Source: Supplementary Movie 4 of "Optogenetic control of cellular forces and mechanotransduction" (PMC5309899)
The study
The authors build light-controlled tools that change where a RhoA activator sits inside cultured MDCK (dog kidney epithelial) cells, and measure the forces the cells exert.

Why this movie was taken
It tests the mitochondrial version of the tool. Cells express optoGEF-RhoA (the catalytic DHPH domain of the RhoA activator ARHGEF11 fused to CRY2-mCherry) and mito-CIBN-GFP, a CRY2 binding partner anchored to the mitochondrial membrane. Blue light makes CRY2 bind CIBN. Cells sit on a soft collagen-coated polyacrylamide gel (12 kPa). Greyscale in both panels is the optoGEF-RhoA (mCherry) signal. Left: red arrows show traction on the gel (red bar 1000 Pa). Right: yellow arrows show the vector change in traction relative to the -50 s frame (yellow bar 500 Pa). The bottom cell (blue dashed square) is illuminated from time 0, one pulse every 10 s for 190 s; the upper cells are not illuminated. The printed clock runs from -50 to 190 s, about 10 s per frame. White scale bar 20 µm.

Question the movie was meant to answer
Do the optoGEF-RhoA distribution and the traction forces change with illumination, how, when, and in which cells?

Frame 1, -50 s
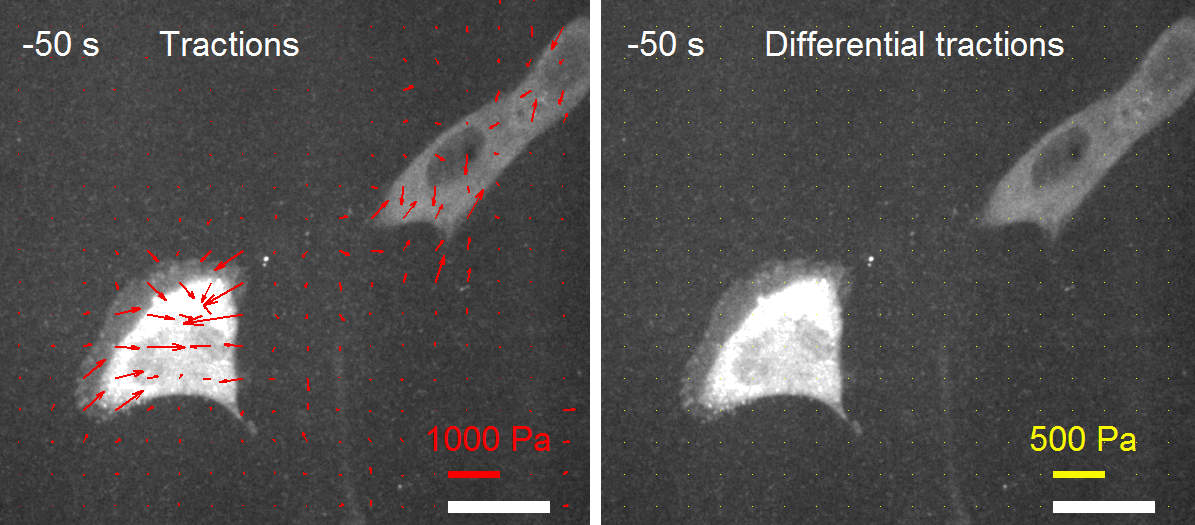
These MDCK cells pull on their gel through adhesions linked to actomyosin. The DHPH domain of ARHGEF11 loads RhoA with GTP, and in many cell types active RhoA works through ROCK and formins to raise myosin II activity and build contractile actin. RhoA must be activated at the plasma membrane to do this, so where the GEF sits matters. With CIBN anchored on mitochondria, blue light should draw optoGEF-RhoA out of the cytosol and away from membrane RhoA. The test is whether that sequestration relaxes the cell, with the unlit upper cells as controls.

Before illumination, optoGEF-RhoA is largely diffuse in the cytoplasm, with no clear mitochondrial network, and the nuclei are dimmer, most plainly in the upper cells. The bottom cell carries much more of it; its thick body is saturated, and its thin, spread margin looks dim probably because it holds less cytoplasm. This cell is already contractile: tractions up to roughly 1 kPa point inward from its margins, and its concave lower edge and trailing tail suggest an edge under tension between adhesions. The upper cells pull more weakly, mostly at the near end. Their lower GEF level might contribute, but one frame cannot show that. Differential tractions are zero by definition, as this is the reference frame.

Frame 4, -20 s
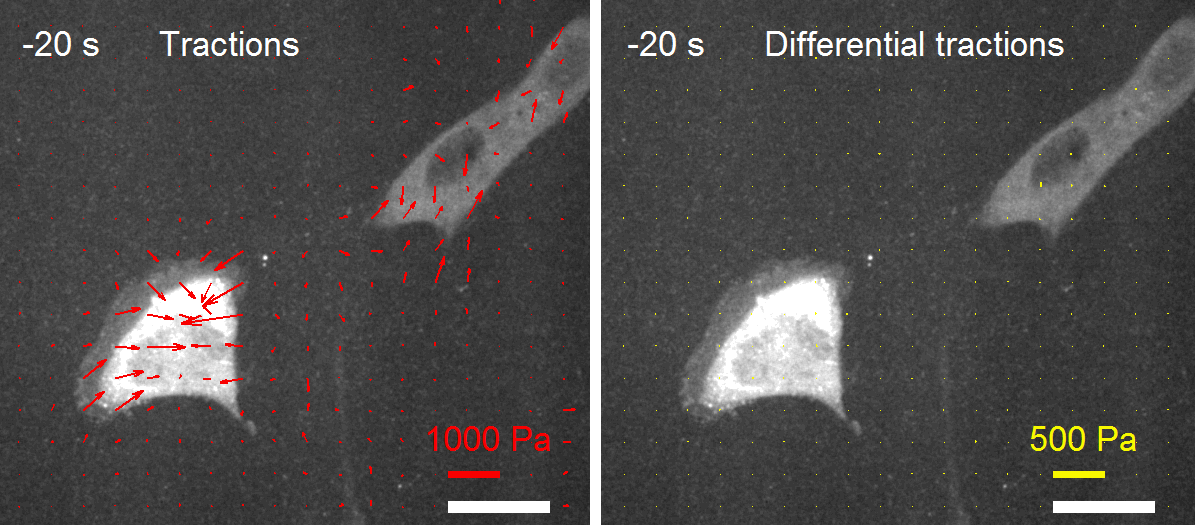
All the cells hold a steady contractile state in the dark. Inward tractions on the bottom cell keep their pattern and size, and its concave lower edge and tail stay put. The differential arrows remain specks of at most a few tens of pascals, much the same under cells as on bare gel. The largest, near the upper cell's nucleus, is still tiny, so this is roughly the noise floor. On this timescale, myosin pulling and the gel's elastic resistance are probably balanced, with RhoA activation and inactivation matched.

OptoGEF-RhoA also stays diffuse in the cytoplasm, with no mitochondrial pattern emerging, although saturation in the bottom cell's thick body could hide a small shift. Imaging mCherry therefore causes no obvious recruitment, as expected because CRY2 responds to blue light. With no drift over 30 s, a later change well above these specks that is confined to the lit cell could be attributed to illumination.

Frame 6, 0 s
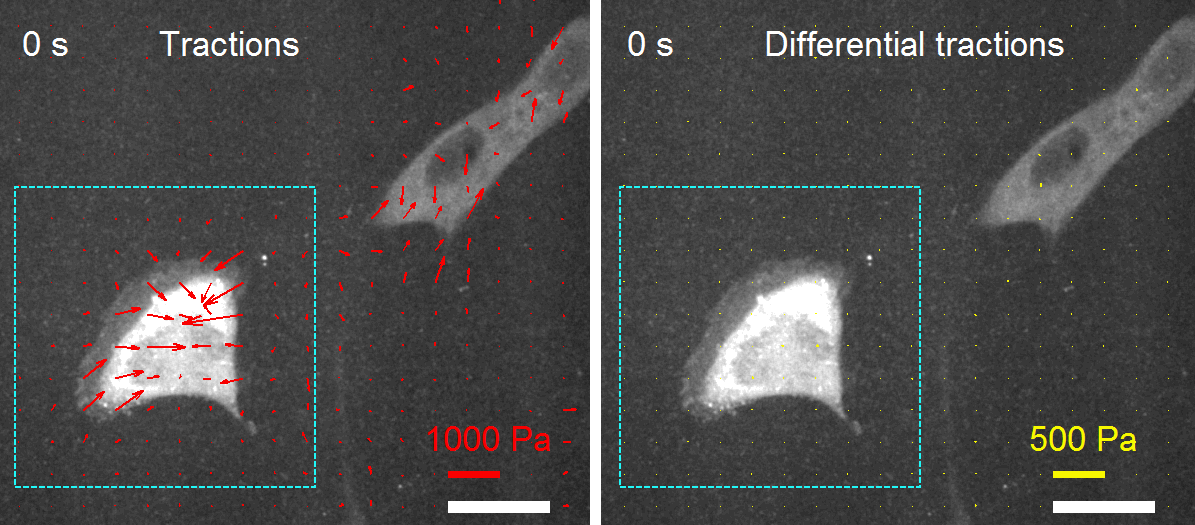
The lit cell has not yet responded as blue light arrives. The inward tractions on the bottom cell keep their strength and pattern, its concave edge and tail hold, and the differential arrows in both the lit and unlit cells remain at the noise floor. Contractility has therefore been stable for the full 50 s before illumination, which makes this frame a sound last baseline.

OptoGEF-RhoA also remains spread through the cytoplasm of the bottom cell, with no mitochondrial pattern distinguishable. In other cells, CRY2 binds CIBN within seconds of a blue pulse, so this image was probably taken before, or too soon after, the first pulse for much of the GEF to be captured. If sequestration works, GEF relocation should come first. Relaxation would probably lag, because existing RhoA-GTP must be hydrolysed and myosin light chains dephosphorylated before the actomyosin loses tension.

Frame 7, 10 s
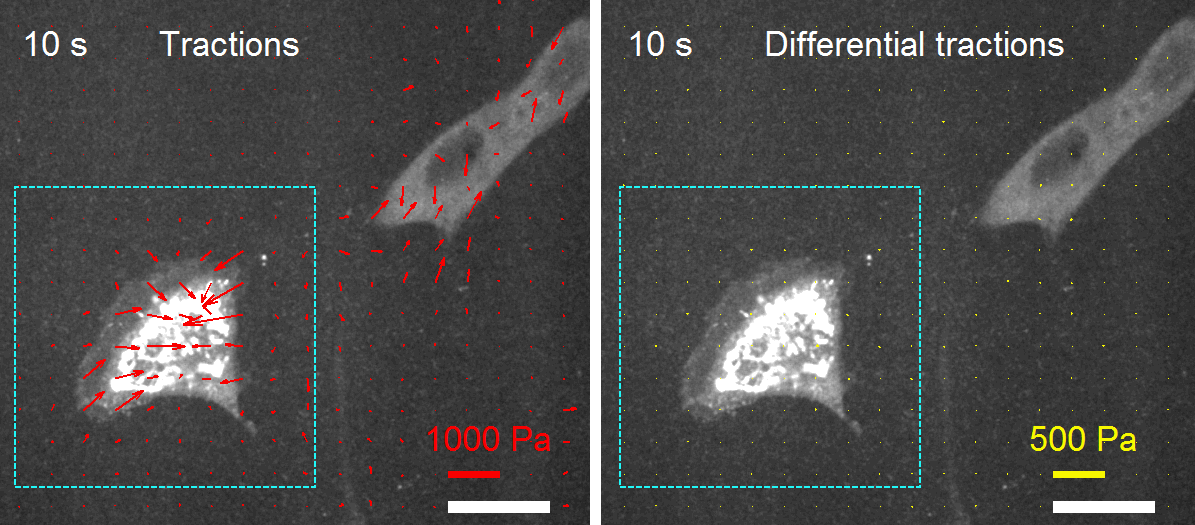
The lit cell has now moved much of its optoGEF-RhoA onto mitochondria. Within 10 s of the first pulse, the diffuse signal has condensed into bright clumps and short, branching threads packed through the cell body, the pattern expected if CRY2 has bound CIBN on the mitochondrial membrane. The cytoplasm between the threads and the thin margin have dimmed, so this GEF probably came from the cytosolic pool; a soluble protein can diffuse across a cell in seconds. Saturated mitochondria prevent a measure of the fraction captured, and some GEF clearly remains outside them. OptoGEF-RhoA stays diffuse in the unlit upper cells, so capture depends on local light.

Contractility has not followed yet. Inward tractions on the lit cell are essentially unchanged, and the differential arrows remain at the noise floor in every cell. Relocation therefore precedes any relaxation, probably because RhoA-GTP and phosphorylated myosin made before capture still sustain tension.

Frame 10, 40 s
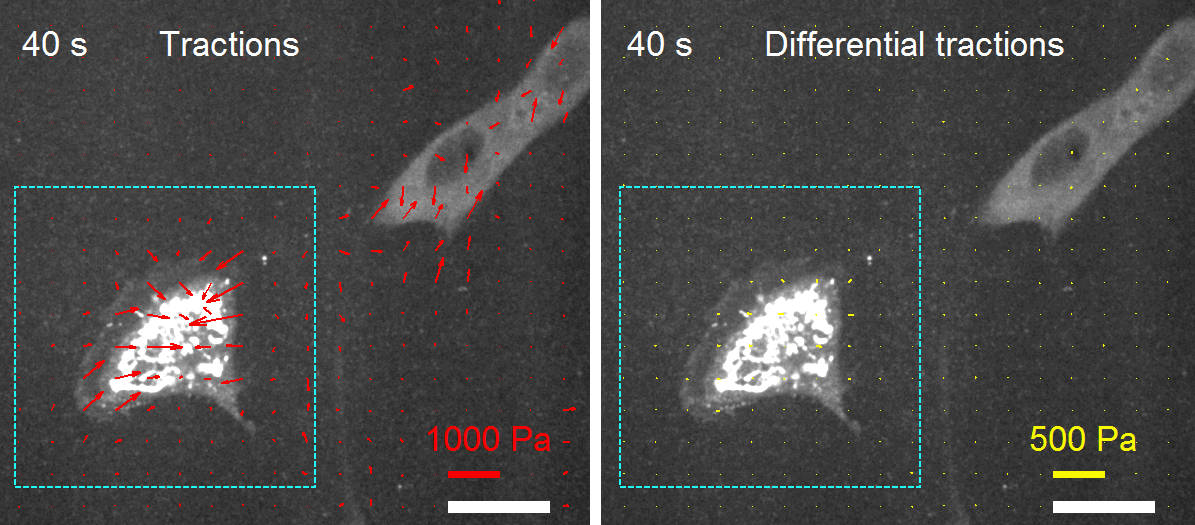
The lit cell has begun to relax. Its inward pulls first shorten at 20–30 s, and by 40 s their summed length is down about 10%. Its differential arrows have grown from specks to short dashes, about 50 Pa at the largest on their printed bar. Small as they are, the dashes on the two flanks lie in opposite directions, each pointing out of the cell and against the local pull, as expected if contraction is easing. The unlit cells stay at the noise floor, which argues against gel or focus drift.

OptoGEF-RhoA capture has also gone further. The cytoplasm between the mitochondria, the thin margin and the lower corner by the tail have dimmed; the unlit cells show no matching loss, so bleaching from mCherry imaging is an unlikely cause.

Force thus trails the main GEF relocation by some 10–20 s, plausibly the time for GAPs to hydrolyse RhoA-GTP and phosphatase to outpace ROCK on myosin light chain. The unchanged tail and lower edge suggest the cell stays anchored while tension falls, although no adhesion marker shows this directly.

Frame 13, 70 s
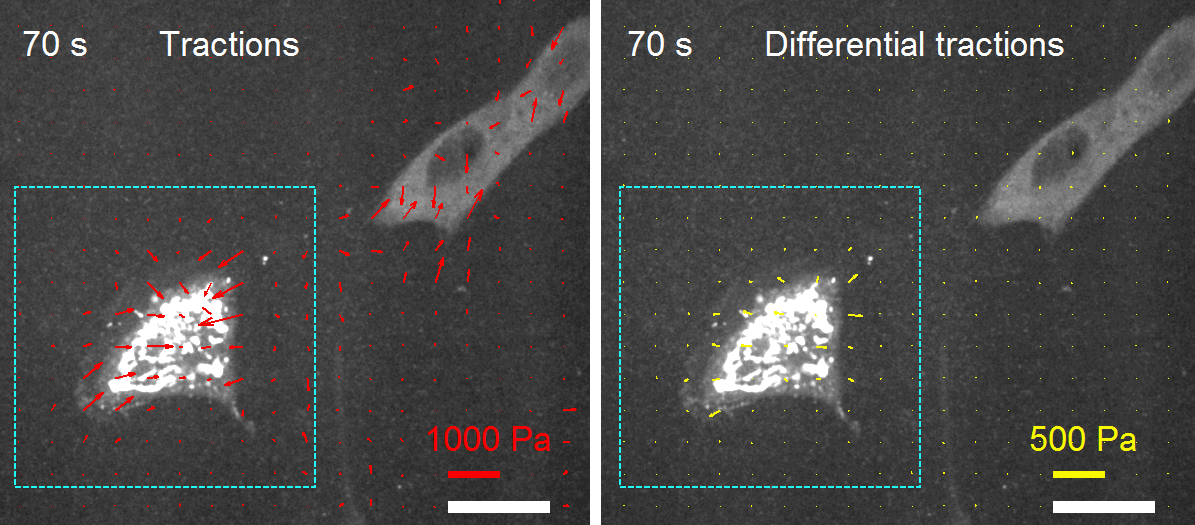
The lit cell is now clearly relaxing. Its differential tractions have lengthened steadily, to about 140 Pa at the largest on their printed bar, and point outward on both flanks, opposite to the inward pull. The inward pulls have together lost about a quarter of their starting length, so contractility is only partly gone. The two printed force bars do not agree: each differential arrow is drawn as long as the shortening of its traction arrow, yet its bar gives half the force, so the fraction lost is safer than the pascals. Opposite sides weaken together while the tail and lower edge hold. This fits falling tension across a connected actomyosin network better than one adhesion letting go.

OptoGEF-RhoA stays on the mitochondria. The upper margin has stopped dimming and only the tail corner still loses signal, so most capture was complete before this main force loss. With less GEF near the membrane, RhoA inactivation probably outpaces loading and myosin activity decays gradually. The unlit cells keep diffuse GEF and near-noise differentials, tying relaxation to illumination, although they cannot exclude a direct effect of blue light.

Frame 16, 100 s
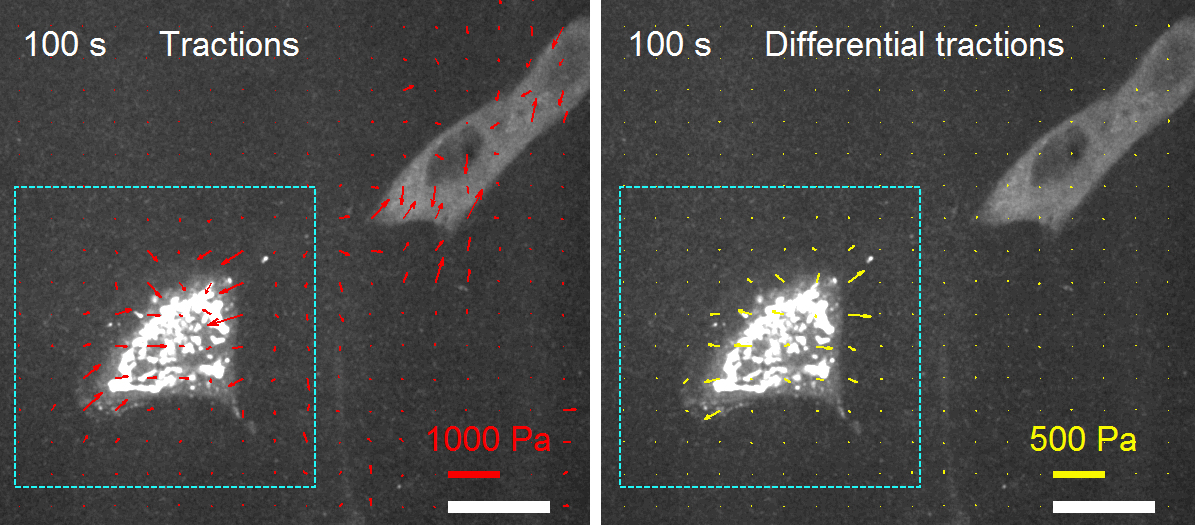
The lit cell keeps relaxing, with no plateau yet. Its outward differential tractions grow in small, even steps to about 220 Pa at the largest on their printed bar, and the inward pulls have together lost nearly 40% of their starting length, as much in this half minute as in the one before. The largest absolute losses are along the upper right edge, where the cell pulled hardest, but the opposite flank has lost a greater share, about half at several sites. The outermost pull at the lower left corner has barely weakened. Because a cell's tractions must balance, losses on both sides suggest tension is falling through a shared actomyosin network, although not equally everywhere.

OptoGEF-RhoA was already on the mitochondria and changes little. Continued force loss with capture nearly complete points to slow steps downstream, probably RhoA-GTP decay and myosin light-chain dephosphorylation. Substantial inward traction remains and the tail and lower edge stay put, so the cell is still anchored, but the thin upper left margin is now so faint that its edge is hard to follow. The unlit cells keep mostly diffuse GEF and near-noise differentials.

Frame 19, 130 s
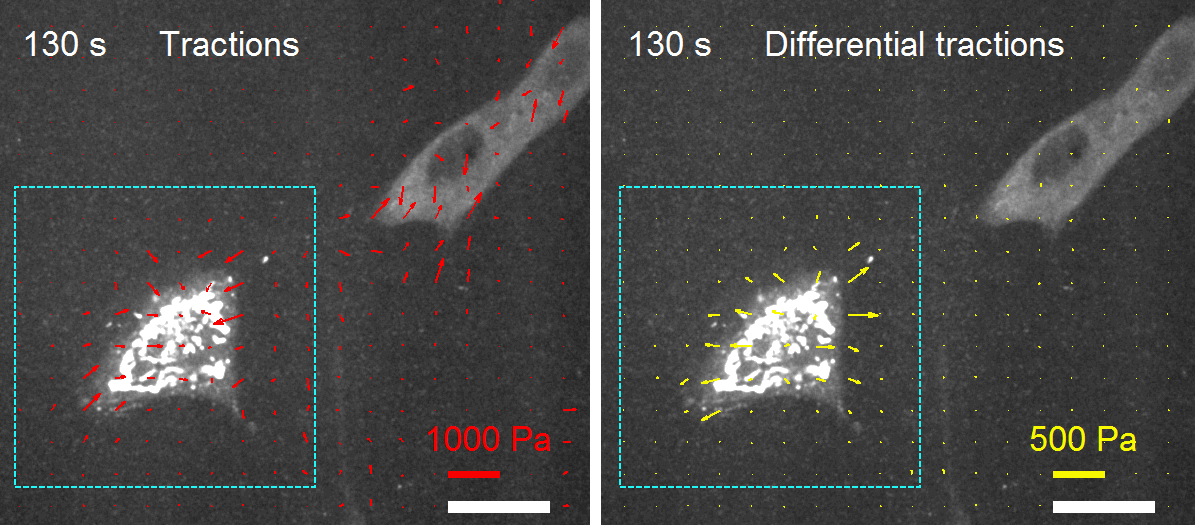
The lit cell is still losing tension and has not reached a new steady state, but the decline is slowing. Its inward pulls have together lost about 47% of their starting length, some 10 percentage points in this half minute against about 14 in each of the two before. The largest outward differential traction reaches about 290 Pa on its printed bar. Differential arrows keep their directions, so relaxation continues along the same axes, but it is uneven: several sites on the left flank have lost about 60% of their pull and the upper right edge about half, while the outermost lower left corner keeps about 85%. Myosin drive probably falls throughout the cell, with local loading or adhesion setting how much each site loses. Some of the largest changes lie just outside the cell edge, so the traction map cannot resolve individual adhesions.

OptoGEF-RhoA holds the same mitochondrial pattern, so downstream decay probably still sets the pace. Inward tractions of several hundred Pa persist, perhaps sustained by endogenous RhoA activators or uncaptured GEF. The tail and lower edge barely move. The unlit cells keep near-noise differentials and largely diffuse GEF, though a few faint bright spots are appearing at the near end of the closest one.

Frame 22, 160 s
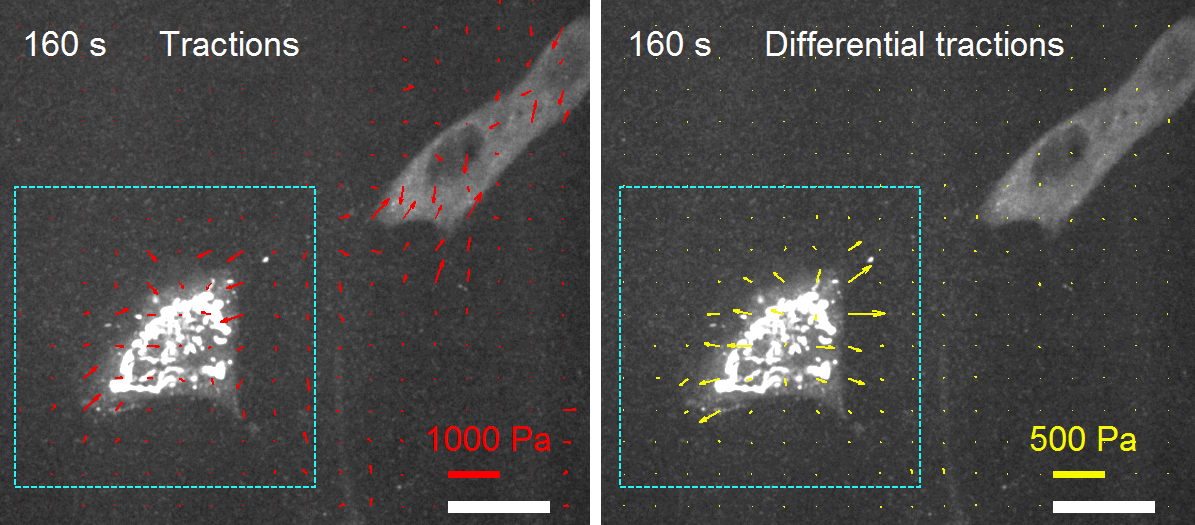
The lit cell is still relaxing, more slowly overall and unevenly between sites. Its inward pulls have together lost about 54% of their starting length, only 6–7 percentage points more than half a minute ago. Its largest outward differential traction, beside the upper right edge, grows from about 290 to 355 Pa on its printed bar as the inward pull there shortens, whereas the outermost pull at the lower left corner barely changes. Local loads may therefore be approaching a new balance at different times, although this is not yet a plateau.

At the upper right site, roughly 450 Pa of inward traction remains of about 1.2 kPa at the start, so the cell has lost about 60% of its original pull there. The residual tension suggests a lower contractile set point rather than collapse, probably maintained by endogenous RhoA activation.

OptoGEF-RhoA stays on mitochondria that shift only slightly, and the lower edge and tail hold, so adhesion release is not needed to explain the loss. The unlit cells keep near-noise differentials. Their GEF is still mostly diffuse, but the bright spots at the near end of the closest cell are now distinct. They could be slight capture by scattered light or vesicles that carry the protein.

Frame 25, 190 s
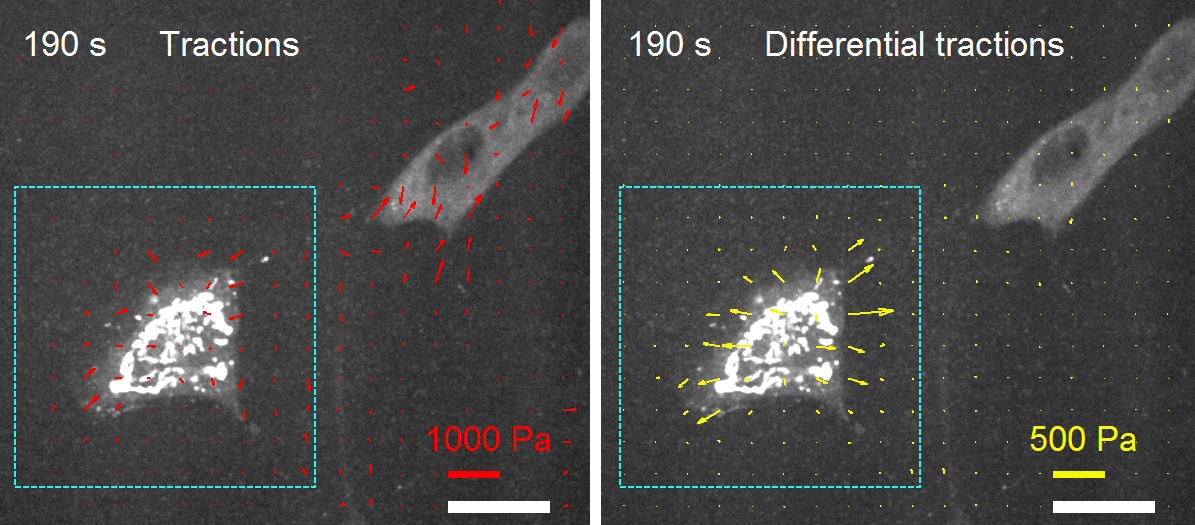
The lit cell is still relaxing when the movie ends, having lost about 60% of its summed inward pull. The last half minute takes another 6 percentage points, about as much as the one before, so there is no plateau. The loss is most pronounced beside the upper right edge, where the outward differential traction grows from about 355 to 430 Pa on its printed bar. Only about 300 Pa of inward traction is left there, roughly a quarter of the starting pull of about 1.2 kPa. Most other sites gain only slightly, and the outermost lower left corner still keeps more than three quarters of its pull. Uneven loss probably reflects local differences in actomyosin loading or adhesion on top of a cell-wide fall in RhoA activity.

OptoGEF-RhoA stays on the mitochondria, and the lower edge and tail move by no more than about 1 µm; the thin upper left margin is too faint to trace. Light thus captured the GEF within 10 s, whereas tension began falling at 20–30 s and kept declining for minutes, consistent with slow downstream decay. The unlit cells keep near-noise differentials and mostly diffuse GEF, apart from the spots at the near end of the closest one. With no dark recovery shown, reversibility remains untested here.

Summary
These MDCK cells pull on the gel through adhesions coupled to actomyosin. In other cells, membrane RhoA-GTP maintains this tension through ROCK, formins and myosin II. From -50 to 0 s, optoGEF-RhoA was diffuse in the cytoplasm and tractions were steady. By 10 s the lit cell had drawn much of its GEF onto thread-like mitochondria, and its cytoplasm, thin margin and tail corner kept dimming until about 40–80 s. Tension followed late. The inward pulls first shortened at 20–30 s, and their summed length was down about 10% at 40 s, 25% at 70 s, nearly 40% at 100 s, 47% at 130 s and 60% at 190 s, slowing after 100 s without a plateau. The lag probably reflects RhoA-GTP hydrolysis and myosin dephosphorylation. The largest differential traction reached about 430 Pa on its printed bar, but the two force bars disagree twofold, so fractions are safer than pascals. At that upper right site about three quarters of the starting pull was gone. The lower edge and tail moved by no more than about 1 µm, so the cell relaxed without obvious retraction, although its thin margin became too faint to follow.

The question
Yes to both, and only clearly in the lit cell. OptoGEF-RhoA moves from diffuse cytoplasm (-50 and 0 s) to mitochondria by 10 s. Traction then falls: inward arrows shorten from 20–30 s, outward differentials are readable by 40 s, and both changes grow to 190 s. The unlit cells keep largely diffuse GEF and near-noise differentials.

The movie clearly answers how distribution and force change, when and where, for this one cell. It only partly shows causation, because no lit cell lacking CIBN or GEF activity is shown. The study's Supplementary Movie 3 helps: the same pulse schedule with CIBN on the plasma membrane makes the lit cluster pull harder, so blue light alone is an unlikely cause of relaxation. Saturation prevents measuring the captured fraction. Reversibility is not tested here; in Supplementary Movie 2, after two pulses, the GEF returns to the cytoplasm within about 5 min, but force is not measured.

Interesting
1. The lit cell relaxes when its cytosolic GEF is captured, which suggests that this GEF was already activating membrane RhoA in the dark. In other cells, overexpressing the same GEF's DH–PH region without recruiting it raises basal RhoA activity (PMC12113259). The lit cell's higher GEF level and stronger pull fit, but cells also differ naturally. Moderately confident. Test: plot dark traction against GEF level across many cells, and repeat with catalytically dead DHPH.

2. Relaxation is uneven: the outermost lower left corner keeps more than three quarters of its pull while nearby sites lose 70–80%. Adhesions there might be more strongly loaded or be fed by endogenous RhoA activators. In the study's Supplementary Movie 7, vinculin-marked adhesions fade by about a third in the first 4 min of light, so adhesion loss could also shape this pattern. Low to moderate confidence, because the traction map is coarse. Test: image vinculin-iRFP and traction in the same cell.

3. The near end of the unlit upper cell gains a few bright spots, faint by about 110–130 s and distinct by 160–190 s, without a clear traction change. Scattered blue light may cause slight capture, with too little GEF removed to alter tension; vesicles or focus could also explain them. Low confidence. Test: check overlap with mito-CIBN-GFP after the movie, and vary the distance to the lit area.

